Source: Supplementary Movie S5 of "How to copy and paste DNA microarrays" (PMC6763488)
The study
The authors develop a way to copy a DNA microarray from one glass slide to another, using solid-phase PCR in a chip of tiny PDMS cavities, and test copies in binding assays.

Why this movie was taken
It is the thrombin assay, a cell-free experiment filmed by label-free reflectometry (SCORE). Left panel ("Original"): a microarray of printed spots of single-stranded DNA, laid out as a date and institute name. Right panel ("Copy"): its copy, made of dots. Both slides were stripped beforehand, so the DNA is single-stranded. The two DNA sequences derive from thrombin aptamers. Slides sit in a flow cell and receive buffer, BSA, thrombin, an anti-thrombin primary antibody and a secondary antibody, with buffer washes; injections are marked in the video. Colour is false colour for the binding signal: blue is low, yellow to red is stronger. It does not distinguish the two sequences. Original spots are about 180 µm wide. No scale bar is visible in the frames seen; frame interval is not stated.

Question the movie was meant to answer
Does signal change on each array as reagents flow over it, when and where, and how do the two panels compare?

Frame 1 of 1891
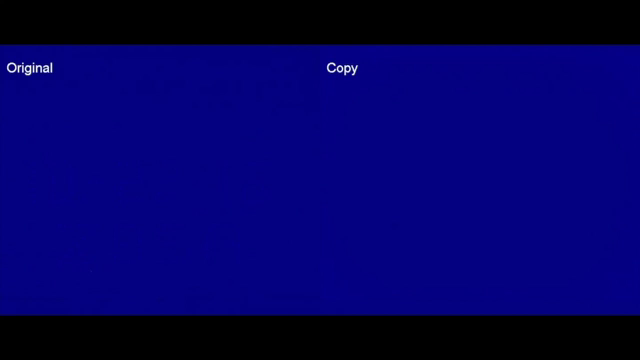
Single-stranded DNA derived from thrombin aptamers is tethered to both slides, as printed spots on the original and PCR-made dots on the copy. In other work, the classic thrombin aptamers fold into G-quadruplex-containing structures that grip positively charged patches on thrombin, the exosites. Function therefore depends on each strand having the right sequence, being free of its complement and folding correctly, which is what the copy must reproduce.

The assay builds a protein stack. BSA should occupy sticky bare surface, thrombin should dock on folded aptamers, the primary antibody should recognise thrombin, and the secondary antibody should bind the primary, adding mass at each step. Reflectometry senses any material that thickens the surface layer, so specific capture must be judged by whether signal follows the DNA pattern and arrives with the right reagent.

At this moment both arrays are at baseline, with uniformly low signal, no legible spots or dots and no injection marked. The DNA is presumably already there but invisible, probably because the signal is referenced to the starting surface and so reports only added material. The frame thus shows no detectable protein layer yet, but cannot tell us whether the strands are folded or equally dense on the two slides.

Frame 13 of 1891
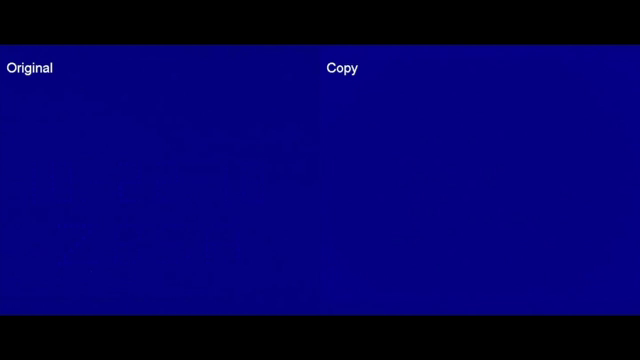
The original's printed strands are starting to add a layer, while the copy's show none. Broken traces along the printed spots were barely present in the first frame and are now roughly twice as strong. They grow steadily and stay on the spots, so they report a change in the DNA layer, although they are still too faint to read.

No injection is marked, so the cause is open. Thrombin may already have reached this slide ahead of any label, or the dense DNA may be swelling, taking up ions or folding in running buffer. Drift of the slide against its reference image is less likely, because the surrounding glass hardly changes.

The copy shows no dot pattern, only a marginal unevenness toward its margins that does not follow the array. Its strands are probably still in buffer, with no protein to capture. The two slides may therefore not be at the same point in the sequence, and each rise has to be judged against its own slide's flow.

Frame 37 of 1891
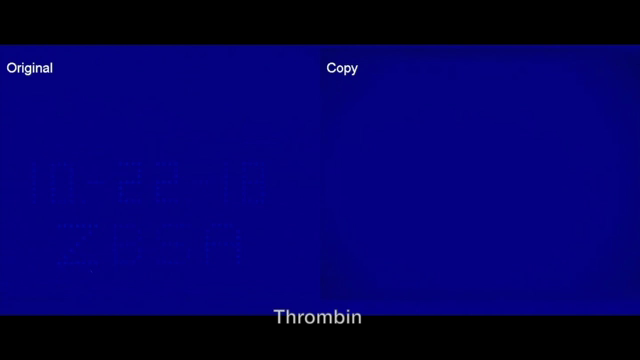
The thrombin label comes on, but the DNA layer on the original was already growing before it appeared. Its printed strands slowly bring the date and "ZBSA" out of the baseline, at a rate that shows no clear jump with the label. If the label follows the copy's injection, thrombin may have reached the original first. Otherwise the dense DNA may be swelling, taking up ions or folding in the buffer, so the growth cannot yet be credited to aptamers capturing thrombin.

The copy's strands show no dot pattern. Its margins rise slightly, then fall abruptly below the centre just as the label appears, which fits a switch of fluid or pressure, or a change of illumination, better than binding. The original's margins show no such drop, which again suggests that the two slides are not being switched together. No BSA injection has been marked before thrombin. In a closely related assay from the same group, BSA was incubated on the slide and then flowed over it before thrombin [PMC7113318], so blocking was probably finished before the movie began.

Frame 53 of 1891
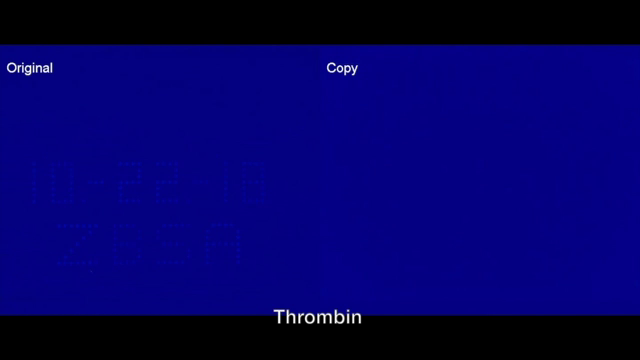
Thrombin is marked as flowing, and the layer on the original's printed strands keeps growing, by roughly a third over this short interval. The date and "ZBSA" are still faint. The growth continues the trend that began before the label without a step, so it is either thrombin that reached this slide early or a slow change in the DNA itself.

On the copy, the lowered margins return to the level of the centre within a few frames and then sit marginally above it, with no dots appearing. Bound protein would be expected to build up and follow the DNA, so this quick reversal supports a passing change in fluid, pressure or illumination as the flow switched.

On the copy, thrombin may still be travelling through the tubing or diffusing to the surface. It is also a small protein, about 37 kDa, so a sparse layer may barely register on a display probably scaled for the heavier antibody stack. The missing pattern therefore does not yet show that the copied strands fail to bind.

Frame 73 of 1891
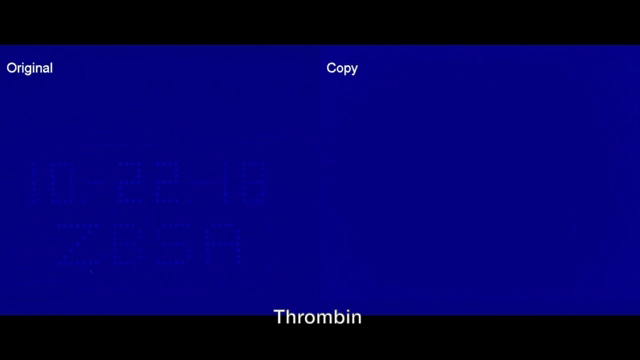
Thrombin is still marked as flowing, and the original's printed strands go on gaining a thin layer, by another 10–30%. The change is hard to see between neighbouring frames but runs in one direction, on the spots and not on the glass between them. A steady climb of this kind is what slow loading of folded aptamers from dilute protein would give. Because it began before the label, a slow change in the DNA itself is not yet excluded. In other work the capture strands bind thrombin better with potassium, which favours their G-quadruplex fold [PMC3231252].

The copy's strands remain undetectable. Only its outer margins sit marginally above the centre, and because this shading ignores the dot layout it probably reflects uneven flow, illumination or nonspecific adsorption. If the copy is being supplied later than the original, thrombin may simply not have arrived. The antibodies, being much larger than thrombin, should test whether thrombin is held on either array.

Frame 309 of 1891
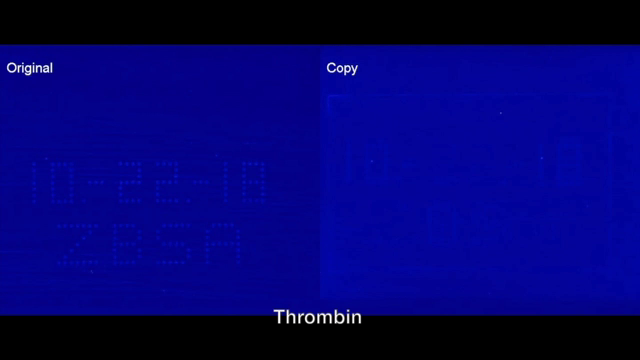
Tethered aptamers are capturing thrombin on both arrays, and on the original the capture already gives way to release. Its printed strands climb steadily to about 2.3 times their level at the last note, with little sign of a plateau. Near frame 225 the original's outer margins dip briefly, as the copy's did when the label appeared. About 40 frames later its spots turn over, losing a third of their layer by the end. Because the dip precedes the loss, buffer has probably replaced thrombin there, although the label is still on. That slide therefore runs ahead of the label, and its growth before the label was probably thrombin too.

The copy's strands respond later and far more weakly, then level off. "10", "18" and "B" carry most of this layer, "S" a little, and "22", "Z" and "A" almost none. Copied strands may be denser or better folded in some characters, or one aptamer may be copied better than the other.

The copy's glass rises as a whole shortly before the characters, which suggests nonspecific adsorption or a refractive-index change. A rectangular outline probably marks where the PDMS chip altered the glass. Isolated specks are more likely aggregates than aptamer binding.

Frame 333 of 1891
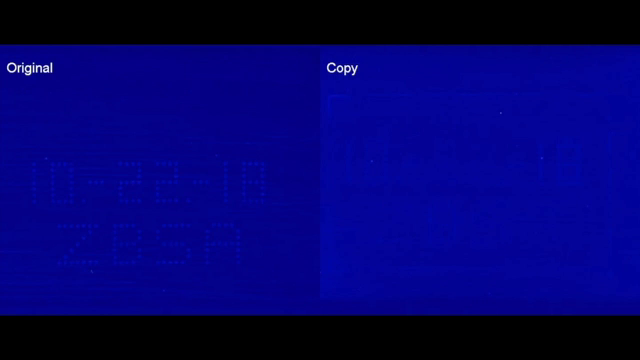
The marked thrombin step is ending, but the two arrays are already doing different things. On the original, the printed strands lose roughly another tenth of their layer, continuing the fall that began well before the label fades. That fits thrombin leaving aptamers in buffer with no free protein to rebind, rather than a steady balance of binding and release. The spots fade evenly across the date and "ZBSA", while the glass between them hardly changes, so drift does not explain it.

On the copy, "10", "18" and "B" hold their level, as expected if thrombin is still being supplied there. Fainter traces elsewhere come and go. The copy therefore seems to be still in its thrombin step when the original is in its wash, and the arrays should be compared stage by stage rather than frame by frame.

The copy's raised background also stays. A refractive-index effect from the thrombin solution should reverse once buffer replaces it, whereas adsorbed protein should largely remain. It is too early to tell which.

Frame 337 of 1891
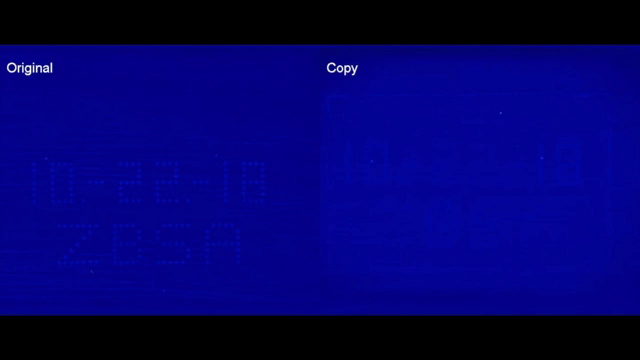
Fluid over the copied array is probably being exchanged as its thrombin step gives way to a wash, while the DNA-patterned layer stays in place. The copy's outer margins, clearest at its upper corner, drop below the centre within a few frames. The same kind of dip accompanied the start of its thrombin injection and, on the original, preceded the loss of thrombin, so it marks a switch in flow, pressure or fluid rather than protein leaving the surface. No new reagent is marked.

The copied "10" and "18" persist through the switch, but buffer may not have reached the array yet. On the original, about 40 frames passed between the dip and the first loss. Fragments of the "22" and the lower line are slightly easier to make out, but so faintly that video compression could explain it, so they are not new capture.

The original's printed strands continue their slow fall, by an amount too small to see over these few frames. The copy's centre stays raised, so the wash has not yet separated adsorbed protein from a refractive-index shift.

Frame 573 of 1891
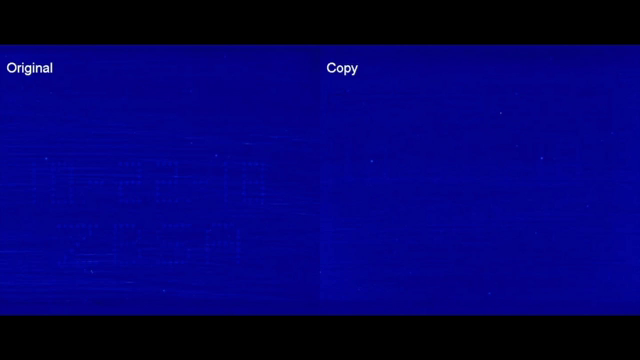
Buffer washes both arrays and thrombin leaves their aptamers. On the original, the printed strands lose thrombin quickly at first and then ever more slowly, as first-order release would, with a time constant near 75–110 frames. By the end about 35–40% of the peak layer remains. The "22", "Z" and "A" hold on to more than "10", "18", "B" and "S", which could reflect two aptamers that release thrombin at different rates. The loss follows the spots and began right after this slide's own flow switch, so it is real release. Streaks strengthen across the glass at the same time, but they only make the characters harder to read.

On the copy, the raised background and rectangular outline drop early in the interval, some 40–70 frames after its own margin dip. The "10" and "18" lose about half of their already weak layer. Loss across bare glass as well as DNA fits thrombin solution being replaced by buffer or loosely adsorbed protein rinsing off, whereas the loss from the characters relative to the glass points to thrombin leaving DNA. The specks stay, now with a few fainter additions, and are more likely stuck particles or aggregates. The antibody steps must show whether thrombin remains.

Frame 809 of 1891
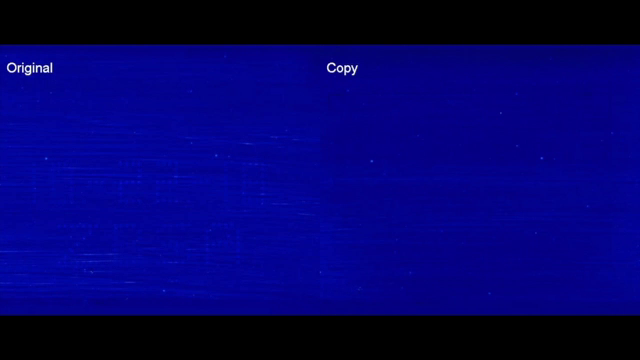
Neither array captures new protein in this stretch, and release on the original runs out. No reagent is marked, so buffer is probably still washing the slides. The printed strands settle to a low plateau. "22", "Z" and "A" have almost stopped losing thrombin and keep about 40% of their peak layer, while "10", "18", "B" and "S" slip a little further, to about 30%. A tightly held fraction is therefore left on both sets of characters. Most of the further loss of legibility comes from streaks that strengthen on the surrounding glass and ignore the DNA layout. They leave the spots in place, so deposits or uneven background along the flow are more likely than movement of the slide.

On the copy, the whole surface brightens early in the interval, then falls back to a little below its earlier level, as a fluid or illumination change would do. The traces of "10" and "18" are now at the limit of visibility, at about a quarter of what they held in thrombin. An antibody, at roughly 150 kDa, would amplify even a sparse remnant.

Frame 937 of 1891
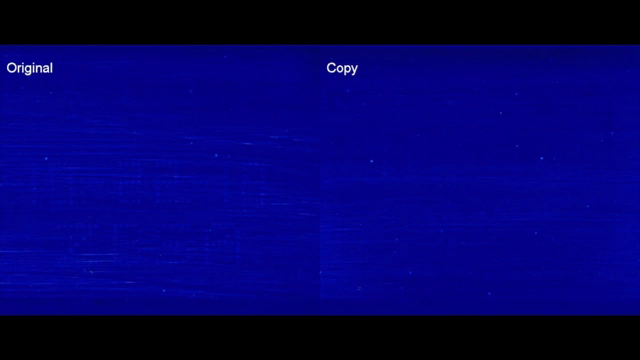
Neither array captures or sheds a detectable DNA-patterned layer, and with no reagent marked the copy is probably still in buffer. The original is switched first. Around frame 845 its outer margins darken briefly, most strongly at its upper corner, the same kind of dip that preceded its thrombin wash, so its next solution is probably on the way. Its strands have not responded clearly by the end of the interval.

Until then the printed strands hold a flat plateau, clearest in the "22" and in fragments of "ZBSA", while the glass around them drifts without taking the pattern with it. A plateau this deep into the wash means little weakly held thrombin is still leaving. What remains is most simply thrombin bound tightly enough to survive. It is larger in "22", "Z" and "A" than in the other characters, so the remnant is not uniform across the array.

The copied "10" and "18" stay at the edge of detection and the other characters show almost nothing. The copy's surface lightens slightly late in the interval, but this ignores the dot layout, so it is probably a fluid or illumination shift rather than binding.

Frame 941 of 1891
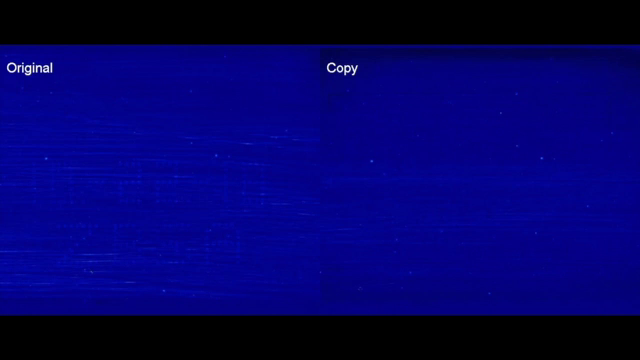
The fluid over the copied array is probably being switched again, with no sign yet of protein joining or leaving the DNA on either slide. The copy's outer margins, most strongly its upper corner, fall below the centre within a few frames. The same dip appeared at the start and end of its thrombin step, so this third one strengthens its link to a change in flow, pressure or fluid rather than to binding. The original's margins dipped about 100 frames earlier, as expected if that slide runs ahead in the same sequence. The adsorbed specks stay in place through the dip, so the surface has not been stripped.

No reagent is marked, but the copy's first dip came as the thrombin label appeared, so the next solution, possibly the primary antibody, may be about to enter.

On the original, the printed strands in the "22" and lower line look slightly crisper, but by no more than compression could produce over so few frames. The copied strands are at the edge of detection, which sets a nearly clean baseline for any antibody rise.

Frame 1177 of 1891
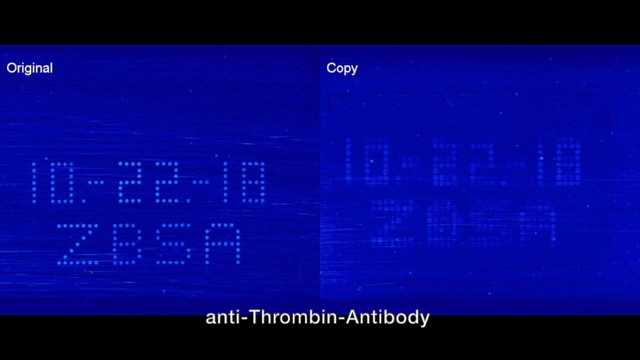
The anti-thrombin antibody is now binding along the DNA pattern on both arrays, the clearest sign so far that aptamers kept thrombin through the wash. The printed strands begin to strengthen shortly before the label appears, then climb steeply until the date and "ZBSA" stand out spot by spot. The copied strands follow from about frame 1000 and reach only about 30% of the printed signal. Relative to its own final level, the copy rises just as fast, with half the gain near frame 1065 against 1070–1080, so its deficit is in amount, not speed.

The copied "22", "Z" and "A" barely responded to thrombin, yet they gain antibody much as "B" does and at about two-thirds of the level in "10" and "18". Either a sparse, tightly held thrombin layer went undetected there, or some antibody sticks directly to DNA. A thrombin-free control would be needed.

The copy's characters have thicker strokes, probably because DNA from one printed spot seeded several neighbouring PCR cavities. Its glass also rises again, fitting nonspecific adsorption or a refractive-index shift. Near frame 1155 the original's margins dip once more, so its antibody supply is probably ending while the label is still on.

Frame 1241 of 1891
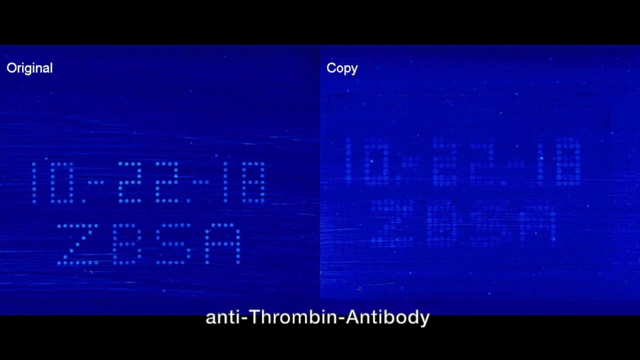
The antibody layer on the original levels off early in the interval, and the copy's is still creeping up. The printed strands flatten about 50 frames after that slide's margins dipped, so the plateau probably reflects an ended antibody supply as much as filled thrombin. Their rise had already been slowing. The surrounding glass darkens, which makes the characters look crisper without new binding. The copied strands gain about another tenth, with the label still on and no sign yet that their supply has stopped.

The amounts held across each array can now be compared. On the original, "22", "Z" and "A" carry more antibody than "10", "18", "B" and "S". These are the same two groups that kept more and less thrombin in the wash, so they may be the two aptamer sequences. The copy does not reproduce this order: "10" and "18" are strongest and "S" weakest. It therefore copies where binding occurs better than how much, probably because PCR yield, stripping or folding differs between cavities or sequences. The copy's raised background persists, so nonspecific antibody and a fluid effect remain unseparated until the wash.

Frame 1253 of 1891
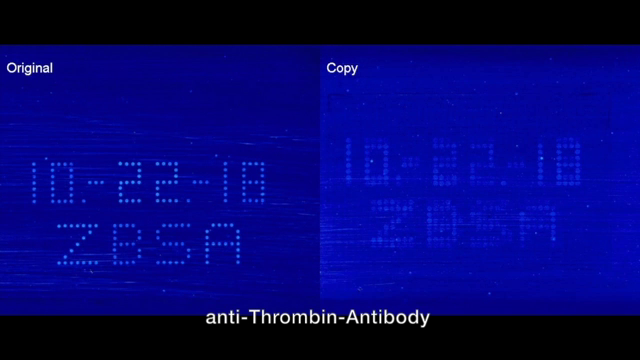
The copy's flow is probably being switched while the antibody–thrombin layer stays on the DNA of both arrays. The copy's outer margins, most strongly its upper corner, fall below the centre within a few frames and have largely recovered by the end. This is the fourth such dip, and the earlier ones came around the start and end of the thrombin step and before the antibody label, so this one probably marks the antibody solution giving way to buffer, with the label lagging. A disturbance in flow or pressure without a change of solution remains possible.

The copied "18" keeps its dots through the dip, and the printed date and "ZBSA" hold their level, so no rapid antibody release is visible. That fits antibody gripping thrombin firmly, probably helped by its two binding arms, but the interval is too short to show slow loss. The copy's background is at most slightly lower, so nonspecific antibody and a refractive-index effect still cannot be separated.

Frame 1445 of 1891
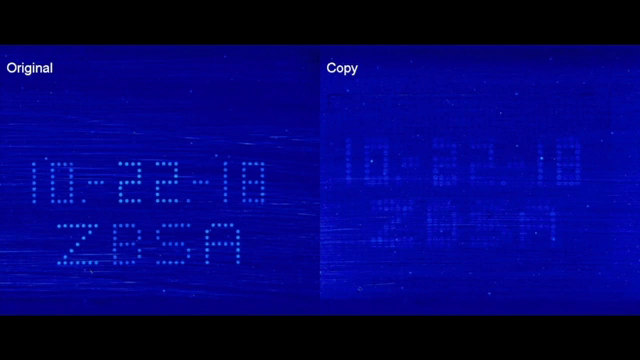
Buffer washes away part of the antibody on the copy, while nearly all of it stays on the original. After the label goes off, the copy's surrounding glass drops within some 80 frames. Its dots lose about a fifth to a quarter of their own layer over the same stretch and then hold steady. The loss is measured against the glass beside them, so it includes material on the DNA, probably weakly attached antibody or antibody leaving together with thrombin. On the original, "10", "18", "B" and "S" lose only a few percent, and "22", "Z" and "A" lose nothing detectable. Denser strands would let one antibody bridge two thrombin molecules and hold more firmly, which could explain the difference.

The copied date and parts of "ZBSA" remain legible, unlike after the thrombin wash, when they sank to traces. In a related assay, antibodies also left far more slowly than thrombin [PMC7113318].

Near frame 1365 the original's margins dip again, and from about 1430 its printed strands start to climb once more, on the spots and not on the glass. No reagent is marked yet, but with this slide running ahead, secondary antibody has probably begun to arrive.

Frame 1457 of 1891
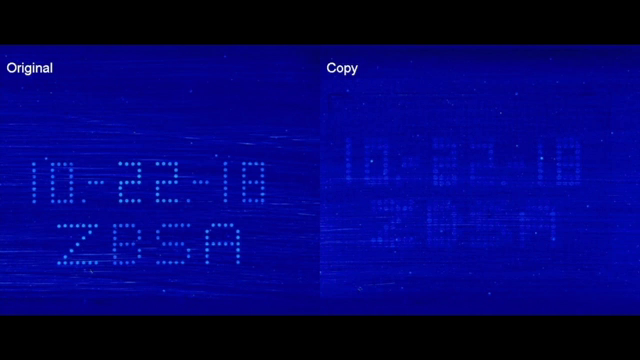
Secondary antibody is probably already building on the original, while the copy is only now being switched. The printed date and "ZBSA" gain a further 3–4% over these few frames, continuing a climb that follows that slide's own margin dip, and the glass between the spots does not rise with them.

The copy's outer margins, most strongly its upper corner, fall below the centre and have partly recovered by the end, the fifth such dip on that slide. Earlier dips came around reagent changes, including just before the primary antibody label, so this one probably announces the secondary antibody there, although none is marked. A flow or pressure disturbance alone remains possible.

The copied "18" keeps the same dots through the dip, and the copy's characters as a whole hold their level, so no antibody is visibly shed. This stable layer is the copy's baseline for the next step. Several secondary antibodies can often bind one primary, so a rise along the characters would support primary antibody being held there, whereas a rise on bare glass could reflect nonspecific sticking or primary antibody adsorbed there.

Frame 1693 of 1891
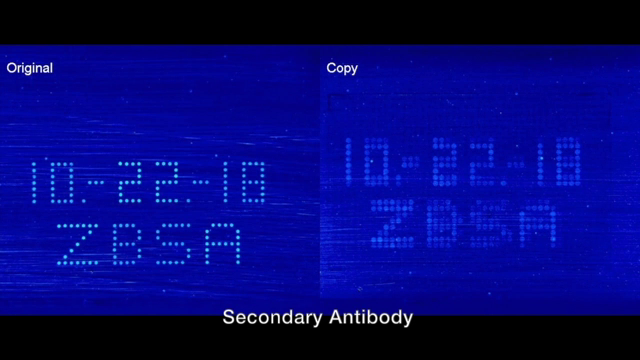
The secondary antibody is now adding a third protein layer along the DNA of both arrays. On the original this began before the label appeared and slows towards a plateau through the interval, as expected when reachable sites on the primary antibody fill. The copied strands start to rise about when the label comes on and keep climbing to the end. Half of the copy's rise comes some 75 frames after the original's, about the same lag as between the two slides' margin dips, so the copy is supplied later rather than binding more slowly.

The copied strands gain almost as much per dot as the printed ones in this step, although they held only about a quarter as much primary antibody. Crowding on the dense printed spots may limit how many secondary antibodies fit there. The copied dots also become easier to tell apart, and "22", "Z" and "A" gain more for what they held than "10", "18" and "B". "S" stays weakest.

The copy's surrounding glass shows no matching rise, which argues against much primary antibody on bare glass. Primary antibody stuck directly to DNA would be amplified too, so dependence on thrombin still needs a thrombin-free control. Near frame 1675 the original's margins dip, probably as buffer takes over there.

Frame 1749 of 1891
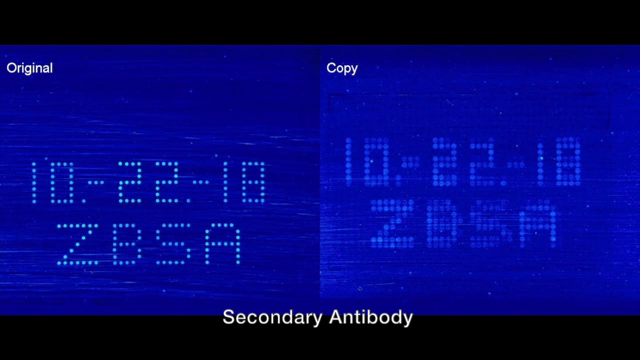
The secondary antibody layer is close to a plateau on the original, with the label still on. The printed date and "ZBSA" add only about another 3%, and no character dims. This slide's margins dipped before the interval, so its supply has probably ended, and the plateau need not mean that every reachable site on the primary antibody is filled.

The copied strands are still gaining, by about a tenth, measured against the glass beside them, so secondary antibody is still being added there. The rise is slowing, as it did on the original at the same stage. Late in the interval the surrounding glass brightens slightly as well. A rise on bare surface fits a fluid or illumination shift better than specific binding, and may precede another flow switch, though none is marked.

The copy's signal remains weaker than the original's even as its rise flattens, so its deficit probably reflects fewer working strands per area rather than slow antibody delivery alone.

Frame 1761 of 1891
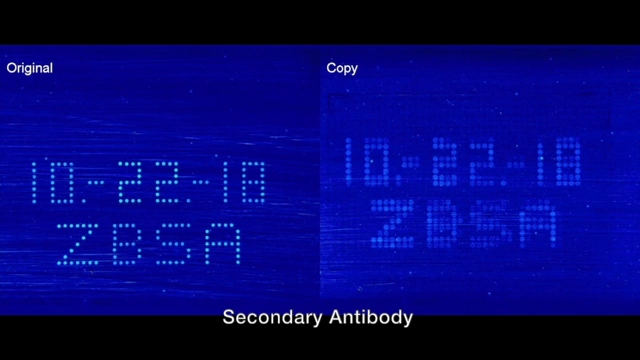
The flow over the copied array is probably being switched again, most likely from secondary antibody to buffer, while the full protein stack stays on the DNA of both slides. The copy's outer margins, most strongly its upper corner, drop quickly and have partly recovered by the end. This is the sixth such dip and the earlier ones clustered around reagent changes, so the label, still on, probably lags the fluid. A pressure or flow disturbance alone remains possible.

The margin brightening in the last note reverses here, which supports a fluid or illumination shift rather than late adsorption to glass. The copied "18" and "A" keep the same dots, with the same stronger and weaker members, and the printed date and "ZBSA" hold their level. Neither array therefore sheds secondary antibody rapidly. The interval is too short to reveal slow release, which a longer wash should test.

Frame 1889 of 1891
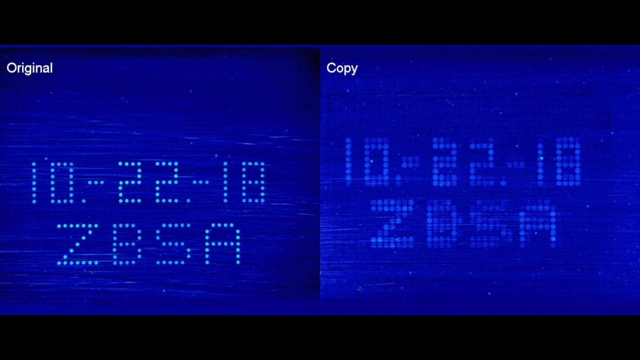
The three-protein stack stays on the DNA of both arrays as buffer probably replaces the secondary antibody, whose label goes off early in the interval. The printed date and "ZBSA" hold their level spot by spot to within about 1%, and the copied dots keep the same stronger and weaker members with no dimming. Neither array shows the marked fading seen after thrombin alone, so the antibodies are probably held firmly, helped by two-armed binding. In a related assay the antibodies likewise came off very slowly compared with thrombin [PMC7113318].

At the very end the original's outer margin darkens abruptly while its spots keep their signal. This is the latest in that slide's own series of dips, which came before each of its earlier changes, so another fluid switch is more likely than protein loss.

Across the movie, both arrays built antibody layers in the DNA pattern, more weakly and unevenly on the copy, and the copy's flow switches came roughly 80–110 frames after the original's. That supports copied strands that still capture thrombin, but without a thrombin-free control, direct antibody sticking to DNA is not excluded.

